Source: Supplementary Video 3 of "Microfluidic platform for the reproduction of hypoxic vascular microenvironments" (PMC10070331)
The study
The authors built a microfluidic device that controls oxygen level and medium flow together, and filmed confluent monolayers of human umbilical vein endothelial cells (HUVECs) under four combinations: 21% or low oxygen, each with or without flow.

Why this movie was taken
By file order it should be the 21% oxygen condition with flow (Nflow); no label in the frames confirms this. Medium was circulated at 100 µl/min, giving a shear stress of about 0.72 Pa. Imaging is phase contrast, with no fluorescent marker, of cells on the glass bottom of the 500 µm wide media channel, which runs vertically. The collagen gel channel with its PDMS pillars (trapezoids) is on the left; a 150 µm PDMS wall and then a gas channel are on the right. Flow is along the channel, but its direction is not marked in the frames. Images were taken every 10 min for 6 h from the start of the experiment, which fits the 37 frames; the movie legend says 5 h. Scale bar 100 µm.

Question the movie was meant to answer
How do the cells of the monolayer move under flow at 21% oxygen, in which direction and how fast, and does this change over time?

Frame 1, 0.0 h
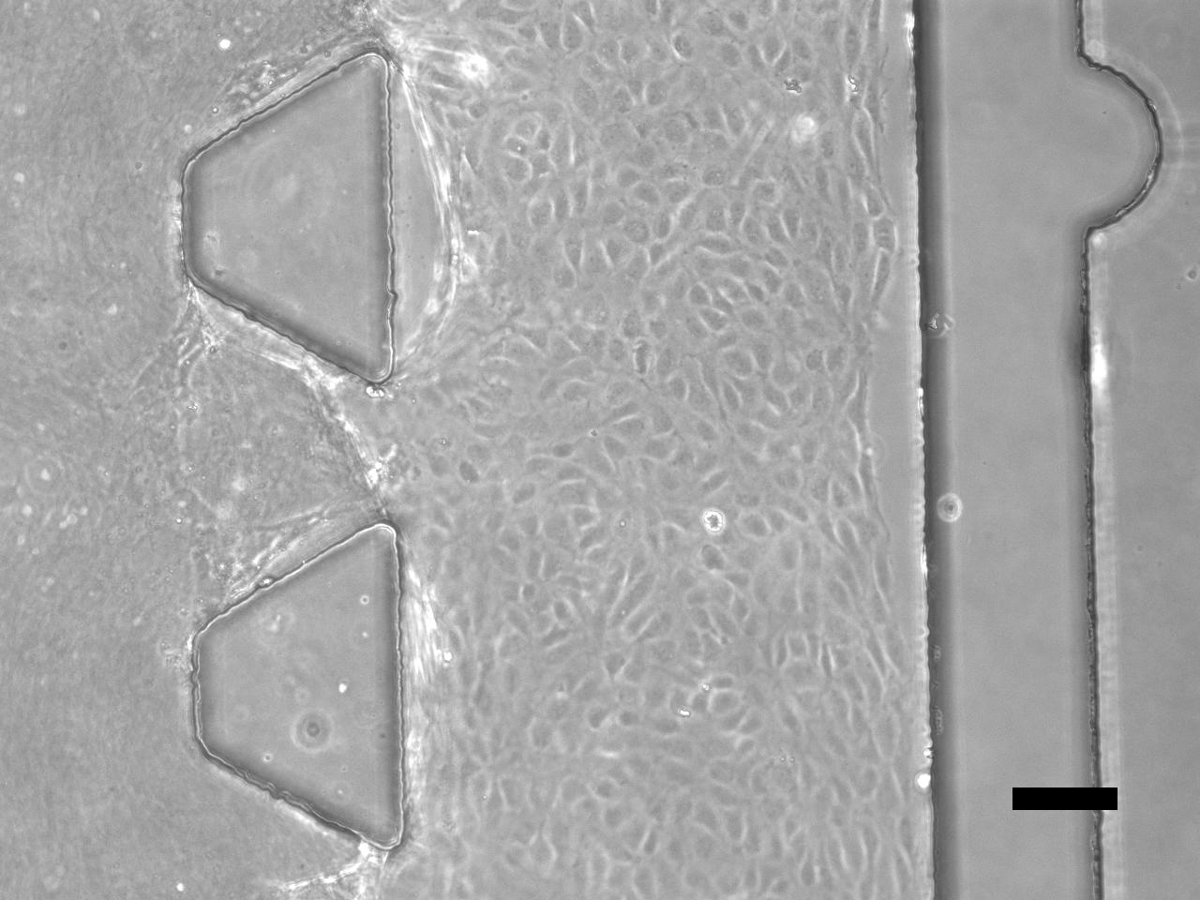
Human umbilical vein endothelial cells line this channel much as they line a vessel, as a single sheet joined by VE-cadherin junctions and anchored to the substrate through integrins. Even a confluent sheet is not static: in a static device from the same field, HUVECs moved randomly in small clusters (PMC10908842). Flow adds a directional cue. From other work, junctional sensors including PECAM-1, VE-cadherin and VEGFR2 detect shear and bias Rac-driven protrusion and polarity within minutes to hours, while full elongation and alignment usually takes many hours to a day. The experiment asks whether about 0.72 Pa at 21% oxygen gives the sheet's movement a direction and speed, and whether these change.

At the start the monolayer is confluent in mid-channel, with tightly packed, cobblestone cells roughly 30 µm across and only a very weak bias along the channel, so it shows no clear shear alignment yet. Cells beside the PDMS wall are slender and parallel to it, probably guided by the boundary, and part of their margin leaves a bare strip up to about 50 µm wide. Beside the upper pillar, bright, stretched strands bow around a second bare crescent. Such bows suggest free margins held taut between anchor points; whether they sit on the glass, the pillar sidewall or collagen cannot be told here. The few rounded, refractile cells may be dividing, dying or loosely attached. One frame cannot reveal migration.

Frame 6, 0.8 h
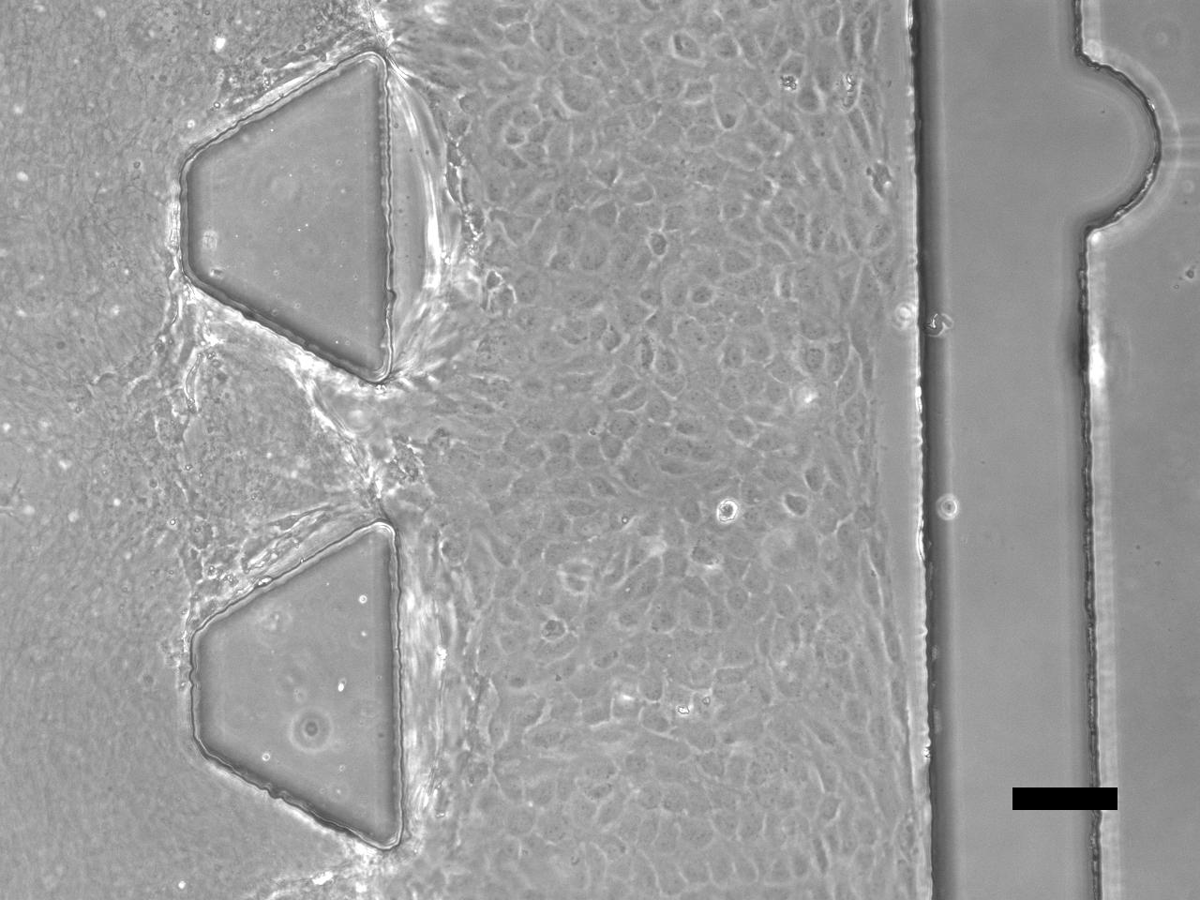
In its first 50 minutes the endothelial sheet stays joined but moves together along the channel, toward the top of the field. The cells shift about 3–4 µm, fastest at the start (about 5 µm/h over the first 40 minutes) and already slowing by 0.8 h; roughly four in five places in the sheet move this way. A rosette of cells near the upper pillar keeps its neighbours and goes about 6 µm with it. Shear could bias the sheet like this, but temperature and focus are also settling, and a group using a similar device leaves out the first hour for such reasons (PMC8475594). One rounded cell in mid-channel creeps about 15 µm, away from the gel and toward the top, faster than the sheet, so it is probably loosely attached. None of this reveals the flow direction.

The mid-channel cells change from small, domed bodies with thick outlines to broader, flatter ones with fainter borders. Flattening under shear is possible, though focus may contribute. They remain cobblestone, consistent with alignment taking many hours.

Along the gel side, jagged, beaded outlines appear from about 0.5 h, probably from ruffling or partial retraction at a margin under tension, although focus may exaggerate this. Blurred round cells that shift between frames are probably loosely attached or floating.

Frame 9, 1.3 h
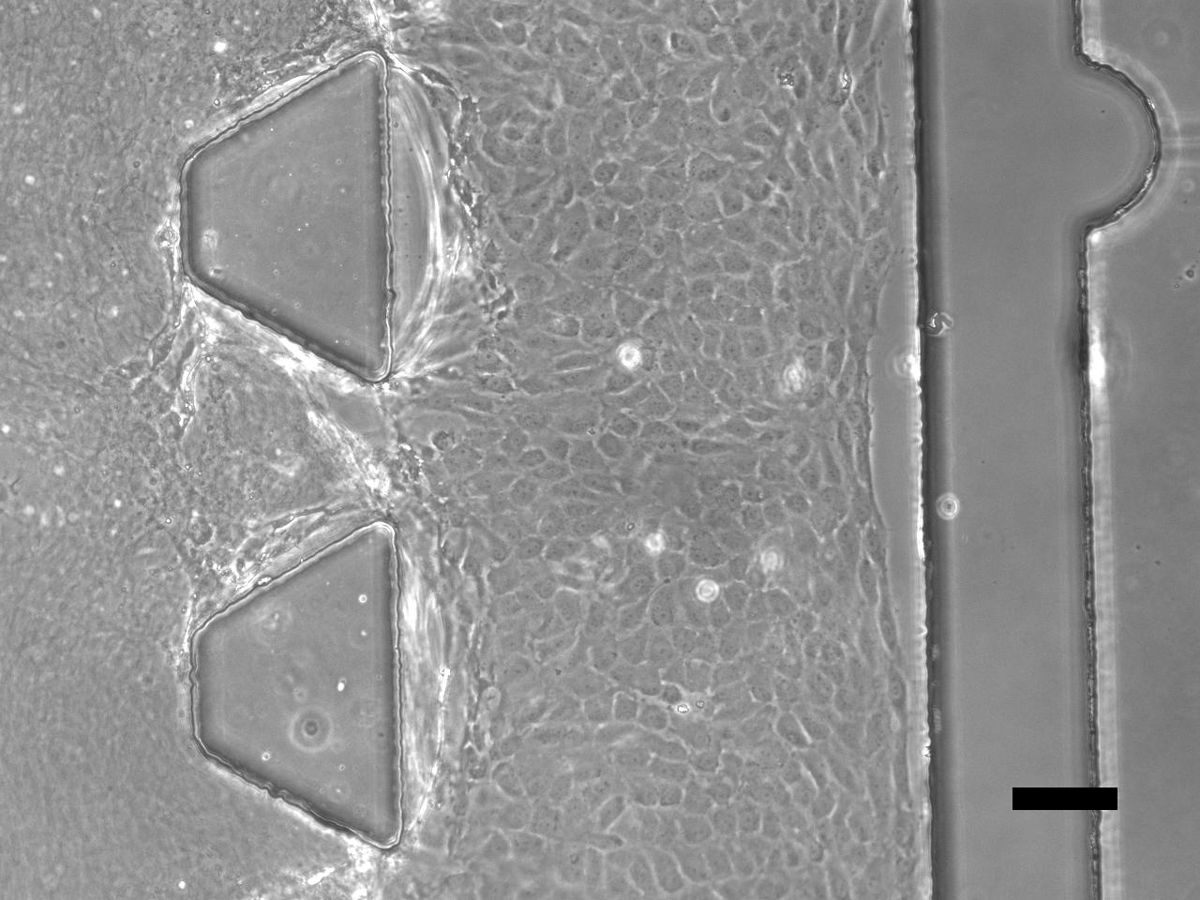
The endothelial sheet's drift along the channel is dying away, to about 1–2 µm/h, while a slow pull toward the gel of about 2 µm/h becomes measurable. Its free margins are also tightening. Along the PDMS wall the bare strip keeps the width it had at 0.0 h, close to 50 µm at its widest, but its border has become smooth and inward-bowed along a row of slender cells. That shape suggests a margin held taut by actomyosin between anchor points. Beside the lower pillar, a narrow lens-shaped gap opens between stretched strands by 1.3 h, as if cells there are being pulled apart.

More cells have become round. One near the lower pillar brightens without moving, as expected if it is rounding up for mitosis or loosening its integrin adhesions; others appear within a frame and may instead have settled from the medium. The rounded cell followed earlier is gone by 1.3 h, having either detached or respread. Two remaining round cells creep roughly 20 µm in opposite directions along the channel, arguing against simple flow transport.

Mid-channel cells remain cobblestone. They stay broad, with thin borders and visible nucleoli, so the flattening seen at 0.8 h has lasted and may be real; borders look sharper partly because image contrast is rising everywhere, even on the fixed pillar edges.

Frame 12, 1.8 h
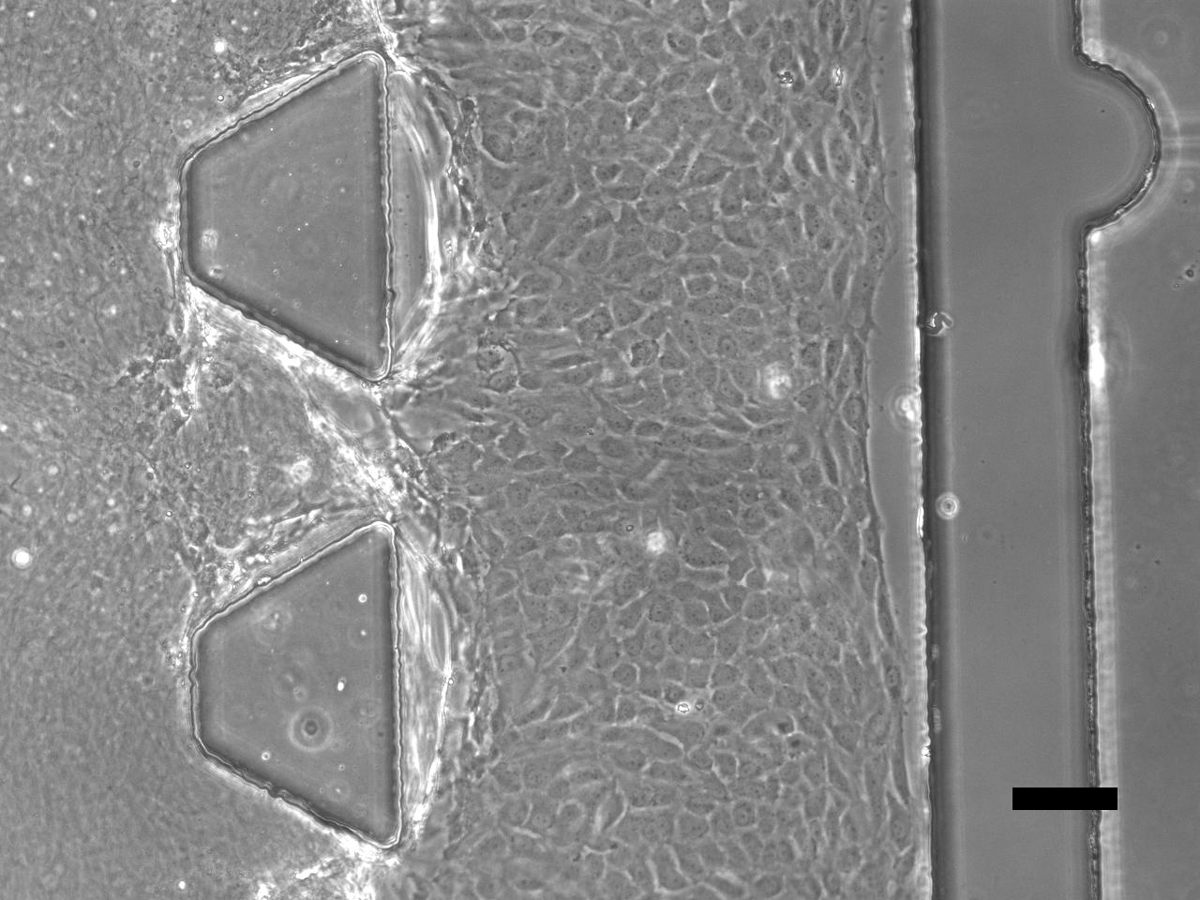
The endothelial sheet has almost stopped moving along the channel but keeps creeping toward the gel at about 2 µm/h, while loosely held cells on top of it shift or leave. One round cell, level with the lower corner of the upper pillar, stays put until 1.5 h, moves about 20 µm toward the bottom of the field by 1.7 h, and is gone by 1.8 h. A dark, granular cell right beside it, visible before it left, stays in the sheet, so the round cell was probably resting on the monolayer with few integrin contacts and was eventually carried off. Another round cell vanishes by 1.5 h without leaving an obvious daughter pair, which favours loss over mitosis; one nearby stays in place.

The creep amounts to only about 1 µm in this half hour, too little to see by eye against cells changing shape. Mid-channel cells remain cobblestone; cells level with the gap between pillars now lie partly across the channel, so flow has not set their axis. The bare strip by the PDMS wall stays roughly 45–50 µm wide, suggesting the taut margin is near force balance. Beside the lower pillar the lens-shaped gap remains open, about 15–20 µm wide and 65 µm long, between taut strands.

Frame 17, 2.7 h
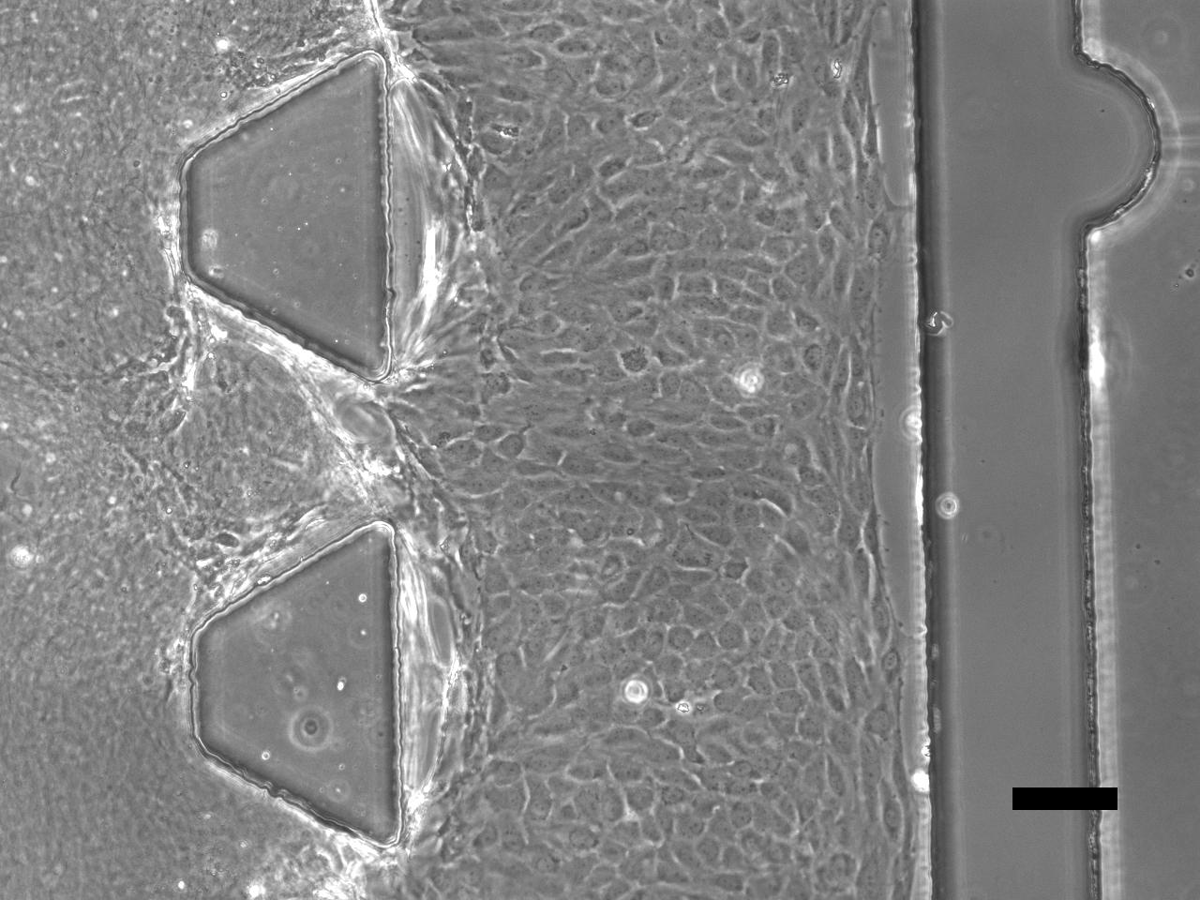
The sheet appears to be reabsorbing one of its rounded cells while its texture increasingly follows its boundaries rather than the flow. The round cell level with the top of the lower pillar dims in place from about 2.3 h and is nearly undetectable by 2.7 h. This gradual fade favours respreading, with integrin contacts re-forming, over being swept off; no daughter pair is evident. Another round cell, bright and new at 2.7 h, could be a floating cell that settled or one that rounded up quickly.

The round cell level with the upper pillar's lower corner creeps about 25 µm toward the gel in 50 min, across the channel. This fits crawling or traction from the sheet beneath better than drag along it, although the sheet itself moves the same way at only about 2 µm/h.

Cells facing the pillar gap now lie more clearly across the channel and fan out around the pillars, and mid-channel as a whole has gained a weak axis across the flow. Tension toward the gel side probably sets this. There is no net drift along the channel. At the PDMS wall, cells begin to re-anchor: from about 2.3 h a bridge reaches the wall level with the middle of the upper pillar and splits the bare strip into two bowed arcs, each still roughly 45 µm wide.

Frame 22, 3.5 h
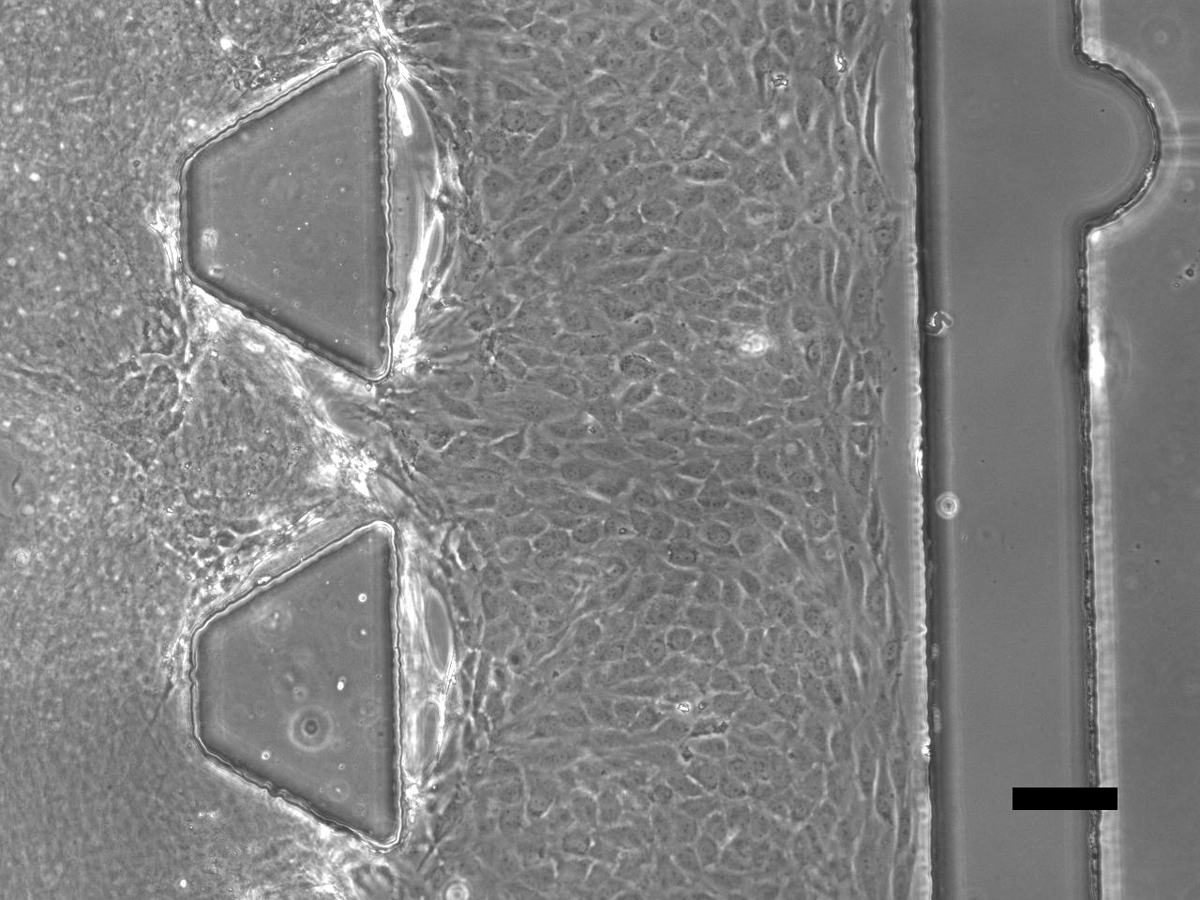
The endothelial sheet still shows no net migration along the channel; it keeps creeping toward the gel at roughly 1.5 µm/h, while single round cells take their own paths over it. The one level with the upper pillar's lower corner has turned from its earlier course toward the gel and moved about 35 µm toward the top of the field. It went fastest before 3.0 h, then slowed as its crisp round outline became irregular, probably because it was gaining integrin contacts and starting to flatten. Its speed is far above the sheet's, so the sheet did not carry it.

The round cell that was new at 2.7 h creeps roughly 15 µm the opposite way, dims by about 3.2 h and is gone by 3.5 h. Respreading fits the dimming, but detachment or division is not excluded.

Beside the upper pillar, the beaded edge becomes less distinct and the bright strands gather into fewer bands, as expected of a margin under tension. Beside the lower pillar the lens-shaped gap has grown to about 27 µm by 80 µm, so tension is pulling cells apart there. At the PDMS wall the margin is instead repairing: the strip narrows as thin, faint lamellae spread over it, and from about 3.0 h some reach the wall level with the pillar gap. Cells still fan around the pillars without flow alignment.

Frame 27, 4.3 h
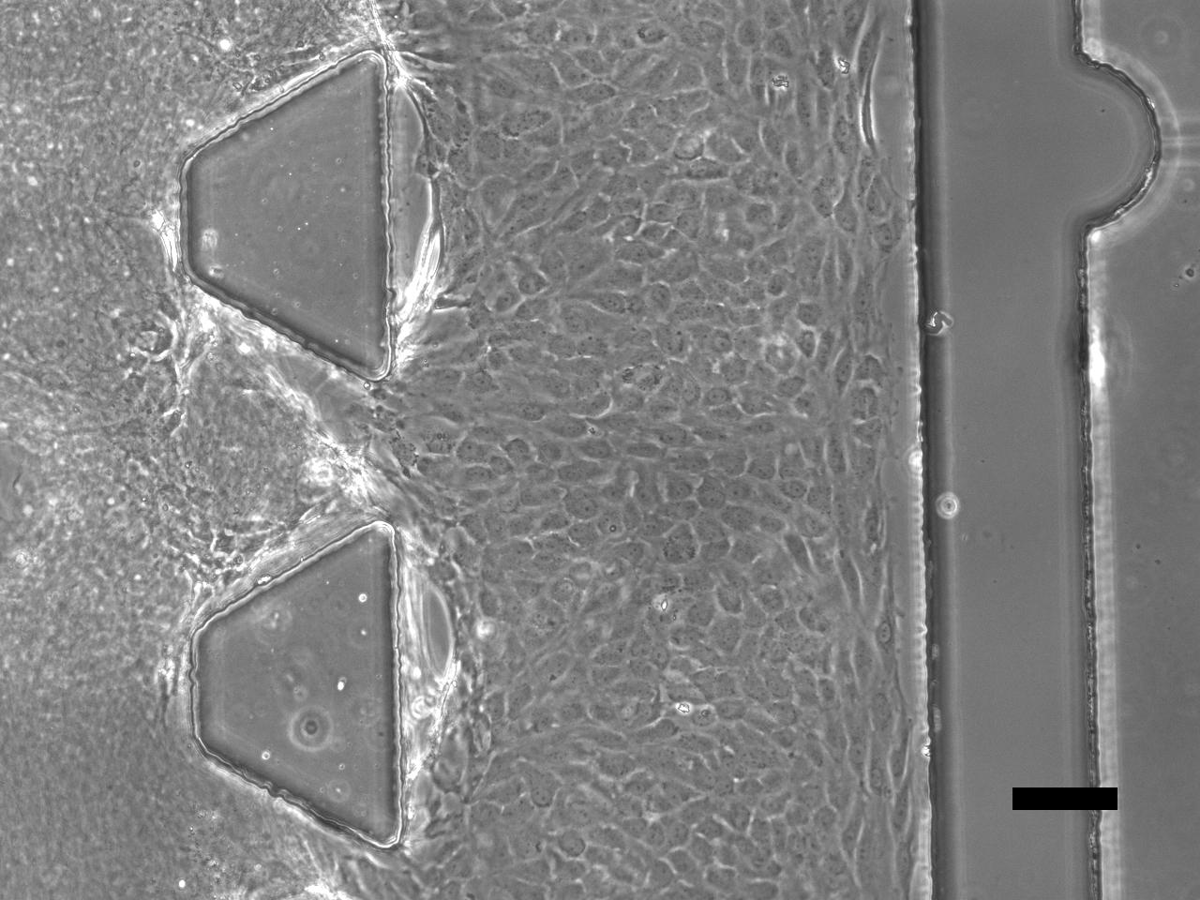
The endothelial sheet appears to be losing damaged cells while it creeps on toward the gel at nearly 2 µm/h, with no net drift along the channel. Near the lower pillar's level, dark, ragged bodies at 3.5 h turn into two refractile ones at 3.7–3.8 h and are gone by 4.0 h. A second dark, granular cluster, level with that pillar's upper part, breaks into small bright and dark pieces by 4.3 h. Ragged outlines and fragments fit dying cells being shed better than division, and the sheet shows no hole where they were; settled debris is another explanation.

The round cell level with the upper pillar's lower corner creeps about 25 µm toward the PDMS wall, changing heading again. It puts out bleb-like bumps at 3.8 h, stays bright until about 4.0 h, then dims into a broad, irregular patch by 4.3 h. Respreading or blebbing could both give this.

Beside the upper pillar, the sheet's upper margin draws into a single thin band about 15–20 µm closer to the pillar, with cells following behind it, and the band spanning the pillar gap lies roughly 10–15 µm deeper toward the gel. Actomyosin tension or forward crawling could do this. The lens-shaped gap beside the lower pillar stays open, now about 90 µm long. Cells facing the pillar gap still lie across the channel, not along the flow.

